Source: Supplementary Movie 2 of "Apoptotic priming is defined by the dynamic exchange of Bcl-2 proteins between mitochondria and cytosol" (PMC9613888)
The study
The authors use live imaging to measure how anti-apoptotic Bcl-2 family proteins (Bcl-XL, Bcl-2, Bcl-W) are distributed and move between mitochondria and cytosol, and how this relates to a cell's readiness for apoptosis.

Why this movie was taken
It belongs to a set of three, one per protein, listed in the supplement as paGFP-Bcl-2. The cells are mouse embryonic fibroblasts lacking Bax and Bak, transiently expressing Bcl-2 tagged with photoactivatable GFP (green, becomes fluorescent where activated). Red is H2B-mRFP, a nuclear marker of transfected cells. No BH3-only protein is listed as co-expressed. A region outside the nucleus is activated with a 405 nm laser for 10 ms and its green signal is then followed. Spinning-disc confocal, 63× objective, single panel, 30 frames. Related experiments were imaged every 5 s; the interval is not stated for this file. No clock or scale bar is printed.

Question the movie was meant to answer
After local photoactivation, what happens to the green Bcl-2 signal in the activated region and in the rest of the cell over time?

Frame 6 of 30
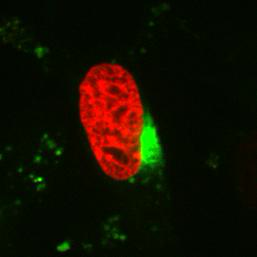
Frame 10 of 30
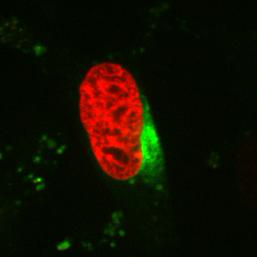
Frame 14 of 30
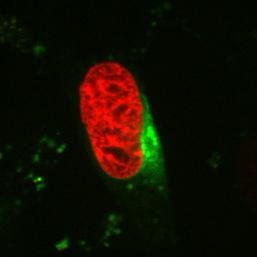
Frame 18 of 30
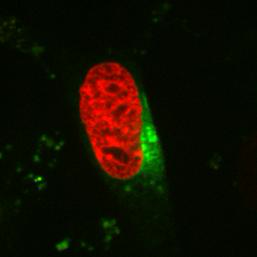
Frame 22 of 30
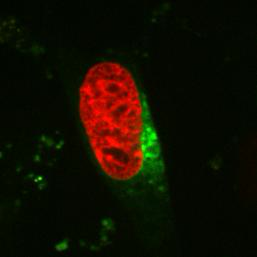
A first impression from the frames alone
Activated Bcl-2 appears to split into a retained, structured pool and a slowly spreading smooth pool. Frames show: the saturated patch resolves into bright clumps and strands that stay where the pulse landed, while a smooth haze fills the near cytoplasm first and the far side of the nucleus last. By the earlier measurements, clumps lose less signal from frame 14 to 30 than the spaces between them. Known: Bcl-2 is tail-anchored and found on both mitochondria and ER. Inference: one protein sits in two membrane compartments, with mitochondrial Bcl-2 exchanging little and ER Bcl-2 diffusing laterally. If so, a single whole-region decay curve would mix two processes and could be misread as retrotranslocation into cytosol.

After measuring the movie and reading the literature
Bcl-2 splits into a staying and spreading pool
In one cell, part of the lit-up survival protein Bcl-2 stays on clumps where it was lit while the rest creeps slowly outwards and around the nucleus without filling it, which fits, but does not prove, movement along the endoplasmic reticulum rather than release into the cell fluid.

What cannot be settled comes first. The movie has no ER or mitochondrial marker, it is the only Bcl-2 movie, and I did not fit diffusion against release and rebinding. The split is seen; its cause is untested.

Bcl-2 is a tail-anchored survival protein known from mitochondria and the endoplasmic reticulum (ER). Here a spot beside the nucleus of one fibroblast is lit at frame 6. The clipped patch resolves into clumps while dimmer pixels empty. With masks from neighbouring frames, bright-quartile signal at frame 29 is 93% of frame 14 and dim-quartile 69%. The rate difference is fragile: masks fixed at frame 14 reverse it, because clumps rearrange. Focus is flat, and the rest of the cell gains about 27k units against 31k lost, so this is mostly redistribution.

The haze advances by distance, half-rise 0, 5, 8, 14 and 15 frames in successive rings, and remains graded at the end. Signal builds at the nuclear edge, 16 to 39 at lower left, visible at high gain, while the distal nuclear interior reaches 2 against 9.5 in distal cytoplasm.

Sister movies sharpen and limit this. Bcl-W fills the nucleus at once, so a soluble pool can be seen in this assay. Bcl-XL lands on distant threads and peaks outside the nuclear edge, whereas Bcl-2 peaks at it. But Bcl-XL also spreads with a lag and leaves the nucleus dark, and Bcl-XL with tBid shows a faint slow far rise. The edge peak holds in 2 of 3 testable sectors, not at the top. The haze is no smoother than Bcl-W's. Of 7 photoactivated Bcl-2 cells (this one plus 6 in Fig. 2C), 3 show a nuclear outline; the other cell without a BH3 protein does not at its display gain. Steady-state GFP-Bcl-2 shows no obvious rim.

I judge ER/nuclear envelope the likeliest home of the haze in this cell (about 65%), with release to cytosol and recapture the main rival (25-30%). That ER spread makes up most of the decay is about 40%.

The paper plots the slower decay, fits one exponential to the whole region, and discusses mitochondria-cytosol exchange. Dual residence is old knowledge. What remains is a live view of the route, in one measured cell. ER and mitochondrial markers, with cb5 and ActA forms of Bcl-2, would decide it.

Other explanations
1. Release to cytosol with recapture (paper's framing), about 25-30% as main source of haze. For: binding and rebinding slows spread, as Bcl-XL shows (half-rise 0-9 frames); a ~50 kDa fusion may enter nuclei slowly; dark nucleus also in Bcl-XL. Against: distal Bcl-2 shows haze and edge signal rather than the bright threads of Bcl-XL, and without recapture a soluble pool should even out, yet the gradient lasts.
2. Mitochondrial movement or network continuity, about 5%. Clumps do rearrange, but this does not give edge signal.
3. Artefact of focus, drift, bleaching or compression, under 5% for the whole pattern. Focus flat, drift about 1.5 px corrected, total nearly conserved. Clipping and mask choice do corrupt clump-versus-gap rates.
4. Overexpression spilling Bcl-2 into ER. Compatible with the reading, not excluded; limits relevance to endogenous Bcl-2.

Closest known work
Nearest opened: PMC9613888 (source): same cell, slow Bcl-2 loss plotted, pools not separated, no ER reading.
PMC2764721 (opened): states Bcl-2 localises to mitochondria and ER and uses cb5 (ER) and ActA (mitochondria) versions; functional study, no movement in the passages read.
PMC4592070 (opened): cites Krajewski 1993 and Lithgow 1994, whose titles place Bcl-2 in nuclear envelope, ER and outer mitochondrial membrane; those originals were not opened.
PMC3594749 (opened): same group, paGFP-Bax moving between cytosol and mitochondria.
PMC11294475, PMC5450235: abstract openings only; Bcl-xL ER pool, and rules of tail-anchor targeting.
Left as new: only the live route, a slow haze and nuclear-edge build-up after photoactivation of Bcl-2, in one measured cell. Nine searches of open literature found no such report; non-open literature not searched.

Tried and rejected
Fixed clump/gap masks: circular, sign flips with mask frame. Focus change: rejected. Bleaching as main cause: rejected. Smooth texture as proof: failed, Bcl-2 haze no smoother than Bcl-W. Slow front or dark nucleus alone as proof of membrane diffusion: rejected, Bcl-XL does both. Rim all round the nucleus: not upheld, 2 of 3 testable sectors. Not done: diffusion-versus-rebinding fit; analysis of Bad and Noxa movies.

